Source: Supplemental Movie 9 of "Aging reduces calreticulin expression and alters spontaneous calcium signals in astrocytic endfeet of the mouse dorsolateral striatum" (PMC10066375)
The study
The authors image acute striatal slices from C57BL/6J mice of different ages to compare calcium signals in astrocyte endfeet, the astrocyte parts that contact blood vessels, and to test which calcium sources they use.

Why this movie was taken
It is the aging-mouse (20–30 months) recording of endfoot mitochondria; Movie 8 is apparently the young counterpart. An AAV expresses the calcium sensor mito7-GCaMP6f in astrocyte mitochondria (astrocyte promoter GfaABC1D); it is presumably the grey signal, brighter when mitochondrial calcium rises. Red is tomato lectin, marking blood vessels. Single panel, confocal, 40× objective, recorded at 1 frame per second. The printed clock runs 0–200 s. The label changes from 'Spontaneous' (normal bath solution) to 'Zero Ca2+' (bath solution with CaCl2 omitted); the paper does not say whether time was cut at the change. Scale bar 15 µm.

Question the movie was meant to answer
Are there calcium events in mitochondria beside the vessels, where and how often, and do their frequency, size or duration differ or stay the same between the two bath solutions?

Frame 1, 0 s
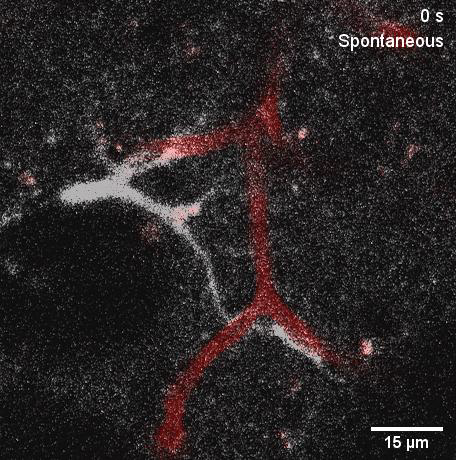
An astrocyte here is coupled to branching striatal capillaries, whose walls are marked by tomato lectin. Its thickest bright portion is only about 4 µm wide, so it is probably a main process whose soma lies outside this plane. It sends one branch onto the upper capillary and a thinner one down to the lower vessel fork. Beyond that fork, a bright strip hugs one capillary branch, as expected of an endfoot, though its connection to this cell is not resolved.

In astrocytes generally, endfeet help regulate water, ions, metabolite supply and vessel tone. Their mitochondria take up calcium through the uniporter (PMC10478152) when nearby cytosolic calcium rises, which buffers the signal and can stimulate ATP production. That calcium may come from the endoplasmic reticulum or enter across the plasma membrane; omitting bath calcium will test how far mitochondrial events depend on external supply.

In normal solution, mito7-GCaMP6f is already bright in the thick process, its branches and the perivascular strip, and weak along most of the capillary wall. One frame cannot separate high resting calcium from an event in progress, or from dense mitochondria and strong expression; the thick process also looks near saturation, which could hide further rises. The large dark area beside the cell is possibly a striatal axon bundle, and the small spots bright in both channels may be age-related lipofuscin.

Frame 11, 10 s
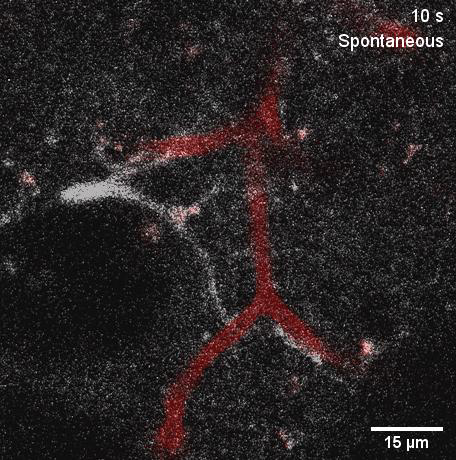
The astrocyte is coming down from a calcium elevation already under way when recording began, so the brightness at 0 s was partly an event rather than only resting calcium or dense mitochondria. Mito7-GCaMP6f stays high for the first 2–3 s, then falls in the branch on the upper capillary and the process toward the vessel fork, leaving a thin, patchy trace by 10 s. The thick process stays brightest, but its bright area shrinks. The perivascular strip fades over the same seconds, suggesting shared calcium dynamics, though not proving it belongs to this cell.

Small constant spots in the sensor channel hold their brightness, which argues against focus drift and fits autofluorescence. The lectin layer is one unchanging still image, so it cannot report focus or vessel movement. Probably cytosolic calcium has dropped, uniporter uptake has slowed, and mitochondria are exporting calcium, mainly through sodium–calcium exchange in brain cells (PMC10478152). Individual mitochondria are not resolved, so some mislocalised cytosolic sensor could contribute. Around 7 s, a fine process beyond the strip brightens briefly, possibly a separate local event.

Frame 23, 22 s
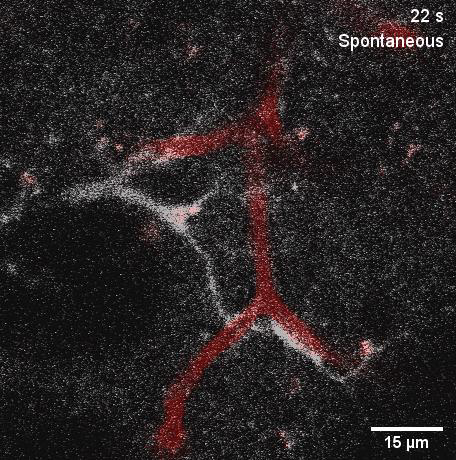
The astrocyte starts a second calcium elevation, this time in its perivascular arm while the thick process is still recovering. The thick process keeps losing mito7-GCaMP6f signal until about 20 s. The fine process beyond the strip brightens first, at 16–17 s. The strip then fills toward the fork, its far part by about 18 s and its near part by about 20 s, and the gap beneath the fork follows only at 21–22 s. The branch point and the process toward the fork already rise at 18–20 s, before that gap is bridged.

This order shows spread along the vessel toward the fork, but the branch point probably fired separately rather than being lit by the endfoot. The bridged gap strengthens the case that the strip is this cell's endfoot. Small constant spots in the sensor channel stay steady, so a focus shift is unlikely. A patch on the middle of the vertical capillary also brightens weakly around 13–19 s.

Mitochondria in this arm are probably taking up calcium from local cytosolic rises; whether it comes from stores or entry is still unknown.

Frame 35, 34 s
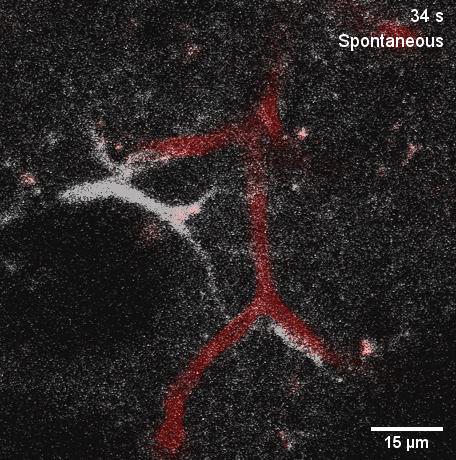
The astrocyte's second calcium elevation is now moving from the branch point into the thick process. Mito7-GCaMP6f holds along the strip and thin connecting process until about 26–28 s, then fades, leaving a patchy thread and a shorter, slightly dimmer strip by 34 s. The junction and thick process climb steeply around 30–33 s, and a side branch passing the end of the upper capillary, barely visible at 22 s, lights up from about 28 s. Signal on that capillary's end rises around 23–28 s, then weakens. A spot on the wall at the upper vessel junction also brightens at about 23–24 s and lingers, possibly another endfoot.

This sequence supports inward spread from the branch point, about 25 µm in 14 s, probably by regenerative release from endoplasmic reticulum. It does not show that the endfoot triggered it. Separate domains firing in turn, or slower mitochondrial uptake in the thick process, could look similar. Opposite changes within one cell argue against focus drift. Mitochondria in the thread are probably already exporting calcium while those in the thick process are still loading.

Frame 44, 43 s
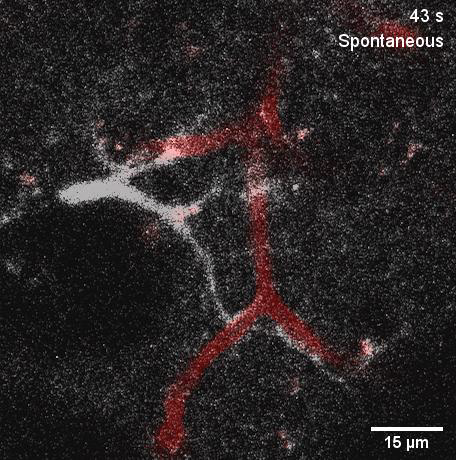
The astrocyte sustains calcium in its thick process while separate perivascular domains become active beside it. At 35–37 s, a fine twig arching from the branch point is traceable to the middle of the vertical capillary, and from about 37 s mito7-GCaMP6f brightens strongly in a patch across that vessel. The patch is therefore probably an endfoot of this cell, loaded outward through the twig. From about 40 s, signal also brightens along the underside of the upper capillary, probably another endfoot.

The thin process toward the vessel fork, still patchy at 38 s, refills at 40–43 s into a continuous thread reaching the capillary wall. The strip beyond the fork instead keeps thinning, while the fine process beyond it reappears. The side branch past the upper capillary also dims.

This mosaic weakens the idea of one inward wave: local domains probably fire semi-independently, or calcium now spreads outward from the branch point and thick process. Either way, mitochondria along different vessel contacts load at different times. The thick process is near saturation, so its true peak is hidden.

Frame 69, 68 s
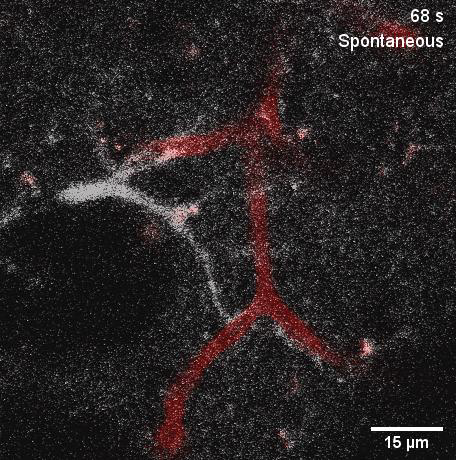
The astrocyte's perivascular strip beyond the fork fires again, then the cell drifts down from its long elevation. Mito7-GCaMP6f in the strip, thin at 43 s, is wide and bright by 47 s, holds through about 56 s, and is faint again by 64 s. The connecting process had refilled a few seconds earlier, so the order along this arm is outward, the reverse of the strip's previous filling. This supports two-way spread or semi-independent domains rather than a fixed endfoot trigger.

Domains also differ in timing and duration. The mid-capillary patch is nearly gone by 51–56 s, with its twig fading alongside. The upper-capillary contact fades by about 51 s, then fires again on its own from 53–54 s and stays active to the end of this interval, while the wall spot at the upper vessel junction returns at about 56–64 s. The thick process stays high throughout, only narrowing and dimming gradually by 60–68 s.

Probably calcium export overtakes uptake soonest in the small perivascular compartments, while the thick process has more mitochondria or a longer cytosolic rise. All this occurs in normal solution, giving a baseline of repeated endfoot events.

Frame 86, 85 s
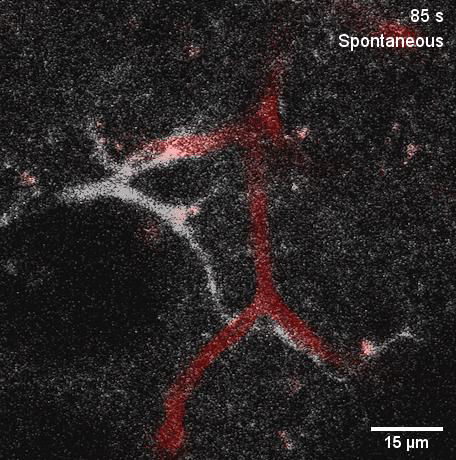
The astrocyte begins a third elevation in its perivascular arm before the thick process has recovered from the last one. Mito7-GCaMP6f drops through the branch point and inner branch until about 75 s and through the thick process until about 80 s, while the thin process toward the fork brightens from 74–76 s. The upper-capillary contact brightens sharply at 76–77 s, well before the junction that connects it. The signal then strengthens at the branch point by 79–82 s and reaches the junction and side branch by 84–85 s, while the far end of the thick process remains dimmer than at 68 s.

The lower strip recovers only from 82–84 s, together with the fine process beyond it and while the gap beneath the fork is still dim. This endfoot therefore probably fired locally rather than by relay through the thread.

At least two vessel contacts and the connecting process thus start nearly separately, and only the inward path looks like a relay, probably through local store release. A shared outside input remains possible. A short twig beside the vertical capillary also flickers around 68–77 s, probably a local event.

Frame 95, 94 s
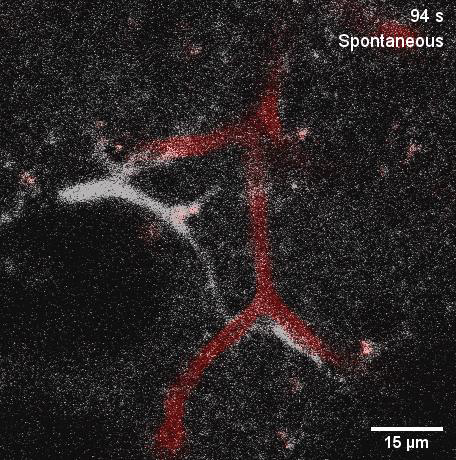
The astrocyte's third elevation now loads the thick process while its thinner parts are already unloading, the same handover as in the second elevation. Mito7-GCaMP6f fills the far end of the thick process from about 86–90 s and remains high at 94 s. The branch on the upper capillary and the side branch passing it hold until about 90 s, then fade; the thread to the fork also thins and becomes patchy.

The gap beneath the fork fills last, at about 87 s, after the strip farther out, as expected if the endfoot fired locally and spread toward the fork. The strip peaks around 87–91 s, then shortens toward the fork, while the far part of the fine process past it has faded by 90 s. The mid-capillary patch also returns modestly from about 86–88 s, making it a recurrent domain, probably of this cell.

The repeated order favours relay from the connecting process into the thick process, but slower uptake there could produce the same lag. Thin compartments probably clear calcium sooner because their cytosolic rise is briefer or their mitochondria fewer.

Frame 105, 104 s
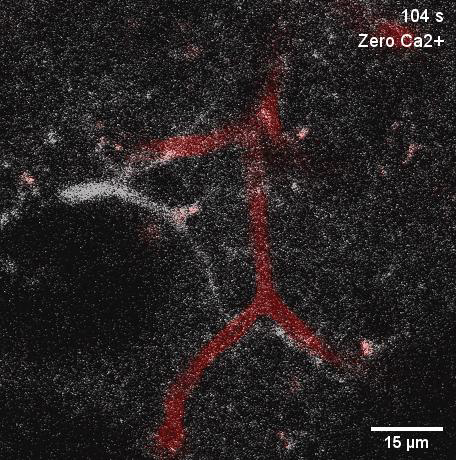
The astrocyte's third elevation is already winding down in normal solution before the label changes to zero calcium at 100 s. From 94 to 99 s, mito7-GCaMP6f fades in the inner branch, the thread to the fork and the perivascular strip, while the mid-capillary patch stays active through 99 s. Around 96 s, and again at 102 s, the fine twig from the branch point arches to the vertical capillary near that patch.

At the label change, the cell's pattern jumps within one frame: the mid-capillary patch vanishes while the junction, inner branch, upper-capillary contact and a spot on the wall at the upper vessel junction brighten together. Opposite jumps, with a break in image noise at the same frame, indicate joined recordings with an unknown time between them, perhaps with a small focus change. The step is therefore not a calcium response, and the fading seen to 104 s may be the tail of an event whose start was not shown.

The thick process and strip are dimmer but not silent at 104 s. This decline cannot be attributed to calcium omission; mitochondria may still be fed by endoplasmic reticulum or residual bath calcium.

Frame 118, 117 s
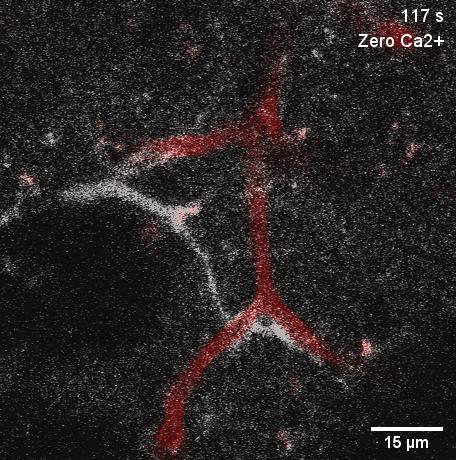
The astrocyte launches a fourth elevation, its first clear one under the zero-calcium label, so omitting bath calcium has not silenced its perivascular mitochondria. Mito7-GCaMP6f keeps fading in the thick process until about 110 s. The upper-capillary contact brightens first, peaking at 113 s and already fading by 117 s, with a weak rise in the mid-capillary patch around 112 s. The inner branch, branch point and thin process toward the fork then strengthen together at about 113 s and form a continuous thread to the capillary wall by 115 s. The gap beneath the fork fills at 115–116 s and the near strip by 117 s, while the far end of the thick process stays dimmer than at 104 s.

Unlike the third elevation, this order runs from the thread through the gap into the strip, at roughly 4 µm/s, so it fits outward relay to the endfoot. The earlier upper-capillary rise suggests more than one starting site. Release from endoplasmic reticulum is the likeliest source, with the mitochondrial uniporter loading from it. Residual bath calcium could still contribute, since omission alone does not chelate it and the wash time is unknown. One event cannot show whether frequency or size has changed.

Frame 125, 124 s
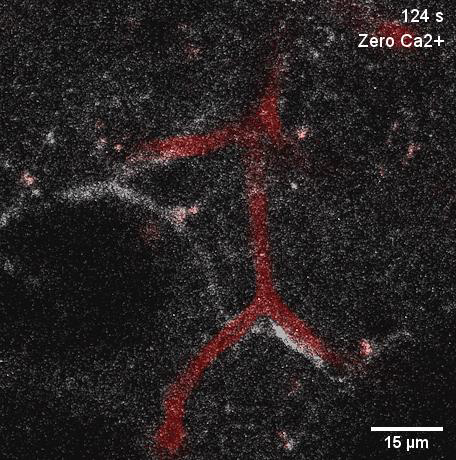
The astrocyte's fourth elevation is collapsing in the connecting process while it travels on into the endfoot. Mito7-GCaMP6f in the thread to the fork weakens from about 119 s and is only a patchy trace by 124 s, and the inner branch dims with it. The perivascular strip instead lengthens along the capillary to about 119-120 s. It then empties beneath the fork but stays bright farther out, and by 123-124 s a fine process past its end lights up. This outward sequence fits calcium relayed from the connecting process, with mitochondria there already exporting it.

The thick process does not take over as in the second and third elevations: it dims too, and the thread's bright phase looks shorter than last time. Weaker store refilling without bath calcium could limit spread and duration, but normal variability or a later handover remains possible. A short twig beside the vertical capillary also appears faintly around 120-122 s, possibly a separate local event.

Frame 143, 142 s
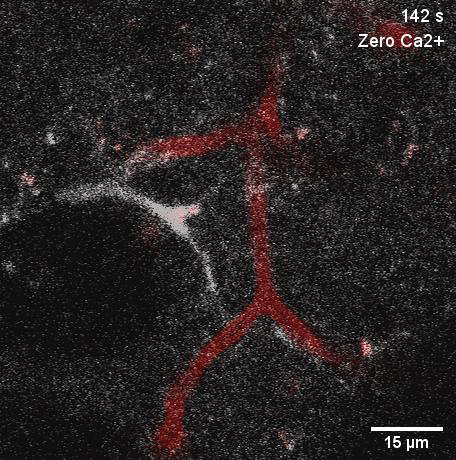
The astrocyte rests, then abruptly starts a fifth elevation, its second clear one without added bath calcium. Its endfoot strip empties to a thin trace by about 127–130 s, while the far end of the fine process past it brightens to a brief peak at 129–131 s, continuing the outward movement of the fourth elevation. The thick process stays dim through 139 s, so the fourth elevation never brought the later handover considered earlier.

Mito7-GCaMP6f rises slightly in the connecting process at 139 s. By 142 s it fills the branch point and runs down the thread, weakening toward the fork. The endfoot has not yet followed, and the thick process is only modestly brighter near the junction. This suggests initiation near the branch point and upper thread rather than an endfoot trigger.

Stores have probably refilled enough for another regenerative release, perhaps with residual bath calcium helping. A rise within about 3 s fits rapid uniporter loading. Other domains act alone beforehand: the mid-capillary patch brightens at 132–135 s while the thread is faint, and the side branch past the upper capillary flashes at about 137–140 s, both favouring local activity.

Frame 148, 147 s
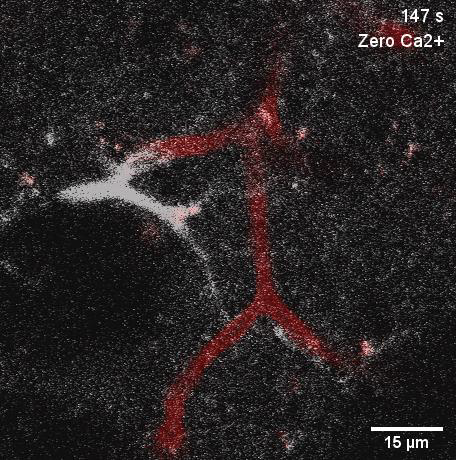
The astrocyte's fifth elevation now sweeps inward and reloads the thick process, so this handover can still occur in bath without added calcium. Mito7-GCaMP6f fills the inner branch to the junction by about 144 s, climbs the branch onto the near end of the upper capillary from 145 s, and strongly fills the thick process by 146–147 s. From the branch point that is about 25 µm in 6 s, or 4 µm/s, a pace that fits regenerative store release relayed along the process, though mitochondrial uptake may lag the cytosolic front. It weakens my suggestion that poor refilling prevented the fourth handover.

The outward arm fails: the thread reaches the capillary wall weakly at 144–145 s and is patchy again by 147 s, and neither the gap beneath the fork nor the endfoot strip brightens. Probably the relay is failing there, or the endfoot is still refractory from the fourth event; a delayed response remains possible. The wall spot at the upper vessel junction, in contrast, lights sharply at 143 s, too far from the front for simple relay, so it is probably a separate or co-driven vessel contact. The mid-capillary patch fades by 147 s.

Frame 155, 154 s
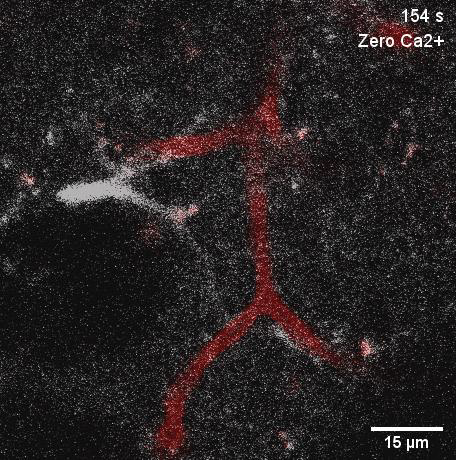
The astrocyte's fifth elevation is now unloading from its thin arms while the thick process stays loaded, so the handover missing from the fourth elevation is complete without added bath calcium. Mito7-GCaMP6f in the inner branch narrows from about 150 s and is granular by 154 s. The thread to the fork is still traceable at 150 s but nearly lost at the end, and the contact on the upper capillary and the wall spot at the upper vessel junction dim as well. The thick process remains bright to its far end, and the side branch past that capillary lights up from about 148 s, later than the junction, consistent with onward relay.

The endfoot strip stays thin, the gap beneath the fork remains at its resting level, and the fine process past it stays faint. The delayed endfoot response I left open has therefore not appeared. Relay probably failed along the thread, through local refractoriness or depleted stores. Because the thick process responds strongly, any store depletion is probably local rather than cell-wide, but one missing endfoot response cannot be blamed on calcium omission.

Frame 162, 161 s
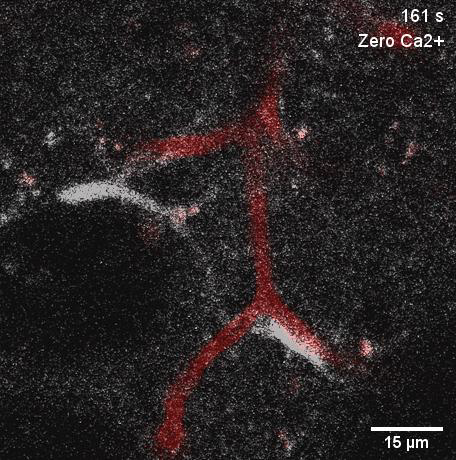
The astrocyte's endfoot now fires largely on its own, under the zero-calcium label. Mito7-GCaMP6f in the strip is thin through 156 s, edges up around 158 s and becomes wide and bright by 160 s. It first strengthens along the capillary away from the fork, then by 161 s fills back beneath it. The thread shows only faint, patchy signal, so this looks like local initiation spreading toward the fork, closer to the second elevation than to the outward relay of the fourth.

The endfoot can therefore still respond strongly, which weakens my suggestion that its stores were depleted. Probably local endoplasmic reticulum release fills nearby mitochondria, though residual bath calcium, a neighbour's input or a weak, much-delayed relay through the thread remains possible.

The thick process narrows slightly but stays loaded, while the inner branch brightens again toward the branch point by 161 s and the arching twig faintly reappears, perhaps the start of another elevation there.

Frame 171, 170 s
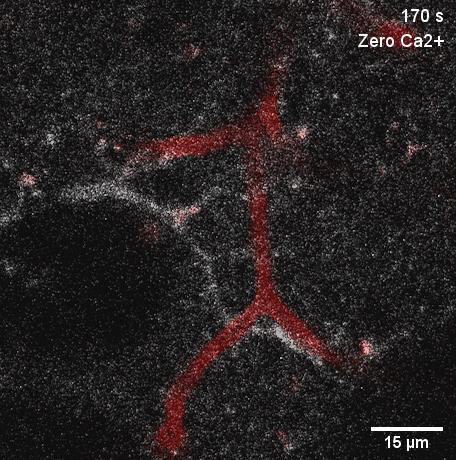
The astrocyte's endfoot passes its elevation inward under the zero-calcium label, but the relay dies out before reaching the thick process. Mito7-GCaMP6f fills the strip beneath the fork by 162 s. The thread then brightens most clearly at its capillary end by 164 s, stays continuous to about 168 s, and is patchy by 170 s. This order supports the local endfoot start proposed at 161 s, although faint earlier signal higher in the thread leaves weak two-way activation possible.

The inner branch's brightening at 161 s did not grow into a new elevation; that branch and the thick process unload together, the latter dropping from near saturation to a granular trace. Probably its store release is refractory so soon after the fifth event, or the incoming signal is too weak.

The strip narrows from about 164 s as the fine process past it lights up by 166–167 s, suggesting outward spread too. Mitochondrial export now probably outpaces uptake in most compartments.

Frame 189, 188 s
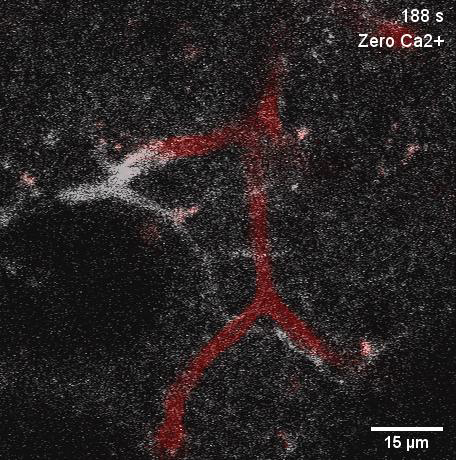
The astrocyte, after a quiet spell, starts a new elevation at a vessel contact on the upper capillary, still without added bath calcium. Mito7-GCaMP6f stays low in the thick process through 185 s. The contact on the capillary's near end lights abruptly at 186 s while the junction is still dim; the branch between them follows at 187 s, and the junction fills by 188 s. The inner branch is then only modestly brighter and the thread to the fork stays faint. The endfoot therefore leads and passes the signal inward, unlike the fifth elevation, which reached the junction from the branch point. Store release there has apparently recovered from the refractoriness I suggested, though residual entry could contribute.

Before that, the arching twig brightens near the branch point from about 170 s to 177 s, and the mid-capillary patch peaks at 178 s, then both fade. That order supports outward relay into the patch as this cell's endfoot. The far part of the lower strip and the fine process past it begin a slow rise from about 185 s, before the new front can reach them, and the short twig beside the vertical capillary lights up around 186–188 s, so these are probably independent.

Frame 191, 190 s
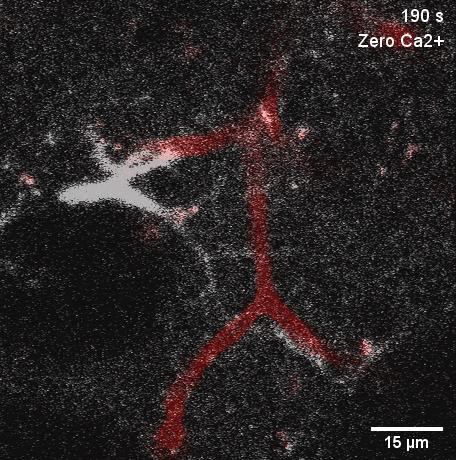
The astrocyte's sixth clear elevation spreads from the junction in several directions at once, and strongly, without added bath calcium. Within 2 s, mito7-GCaMP6f fills the thick process toward saturation, climbs the side branch passing the upper capillary, and extends along that capillary's underside, away from the junction. The inner branch fills progressively toward the branch point at roughly 4–6 µm/s, so this event travels outward where the fifth travelled inward. The start at the capillary's near end means the endfoot first drove the junction, and both the cell's interior and the rest of the same contact then filled.

Near-simultaneous loading of the thick process and thin branches contrasts with earlier handovers, so slow uptake in the thick process cannot fully explain those lags; the starting site probably matters more. Only the upper thread brightens slightly, while the far part of the lower endfoot strip keeps rising slowly. Endoplasmic reticulum release remains the likeliest source, with residual entry possible. The wall spot at the upper vessel junction lights sharply at 190 s, as it did at 143 s, so it is a recurrent vessel-associated domain, perhaps co-driven with this cell.

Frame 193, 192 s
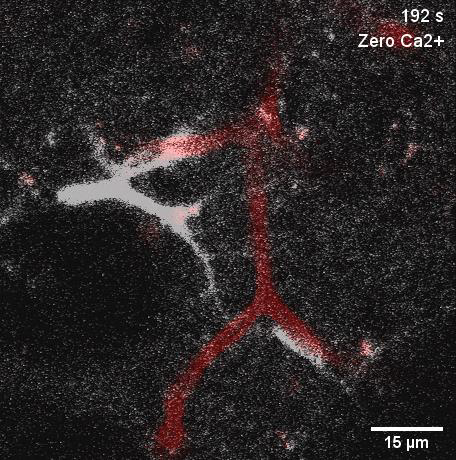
The astrocyte's sixth elevation now recruits nearly the whole visible arbor, including both main endfoot regions, without added bath calcium. Mito7-GCaMP6f fills the inner branch past the branch point by 191 s, and by 192 s it descends the thread, fading just short of the fork. A short spur, probably the base of the arching twig, brightens too. On the upper capillary, signal spreads to the opposite wall, as expected of an endfoot wrapping the vessel.

The lower strip fills from its far part toward the fork: that part has been rising since before 190 s and is bright by 192 s, the near part rises only at 191–192 s, and the gap beneath the fork is still dim. The thread's last stretch also remains weak. The endfoot therefore probably fired locally, joined by rather than lit by the incoming front, although an invisible cytosolic signal could have promoted it.

Endfoot stores have evidently recovered enough for strong release, and mitochondria still load within about 2–3 s. That argues against progressive depletion so far, though residual bath calcium could help refill them.

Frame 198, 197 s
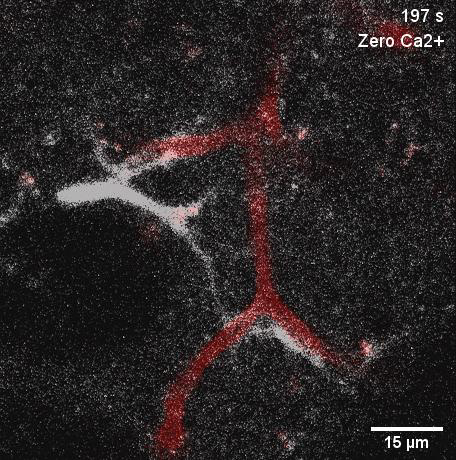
The astrocyte's sixth elevation completes its spread to the lower vessel fork and is already unloading from the upper endfoot, without added bath calcium. Mito7-GCaMP6f reaches the end of the thread at the capillary wall by 193 s, and the gap beneath the fork fills over 193–194 s, after the strip farther out was already bright. The thread's last stretch therefore contains responsive mitochondria, and the order again favours local endfoot firing, with two fronts meeting near the fork. The fine process past the strip, already brightening before 190 s, is clearest at 193–194 s.

From 194–195 s the upper capillary contact fades, and the inner branch and thread narrow, while the thick process stays near saturation. Export probably overtakes uptake first in thin compartments, as in normal solution. The wall spot at the upper vessel junction decays over about 6 s and is low by 197 s, a real event rather than noise.

Repeated strong events show that calcium omission has not silenced this cell, though one cell cannot establish equal frequency or size.

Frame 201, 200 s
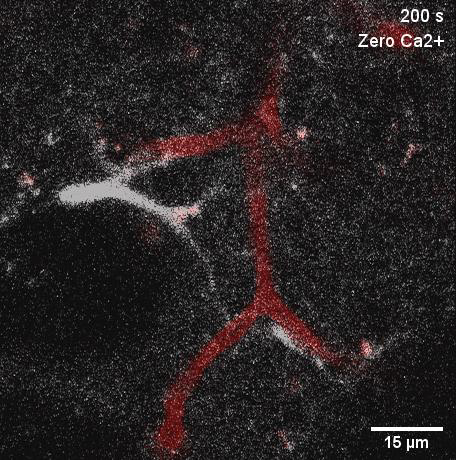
The astrocyte ends the recording unloading its sixth elevation from the vessel contacts inward, still without added bath calcium. Mito7-GCaMP6f clears from the gap beneath the fork by about 199–200 s. The endfoot strip shortens to a compact bright stretch with a patchy far end, and the thread becomes granular. The upper capillary contact and side branch also fade, while the thick process narrows only slightly and stays near saturation. The arching twig shows a faint, longer trace toward the vertical capillary from 198 s, possibly a weak outward relay, but the mid-capillary patch does not clearly follow.

Mitochondrial export probably overtakes uptake first in the thin perivascular compartments, as it did in normal solution. Endfoot mitochondria fired repeatedly in both roughly 100 s periods, favouring internal stores as the main source. The two complete lower-endfoot events under the zero-calcium label were briefer, about 10–11 s at half height against 15–17 s before, and slightly brighter, so spread and decay were not simply the same. Residual bath calcium, the time cut, so few events and a single cell prevent deciding whether calcium omission caused this.

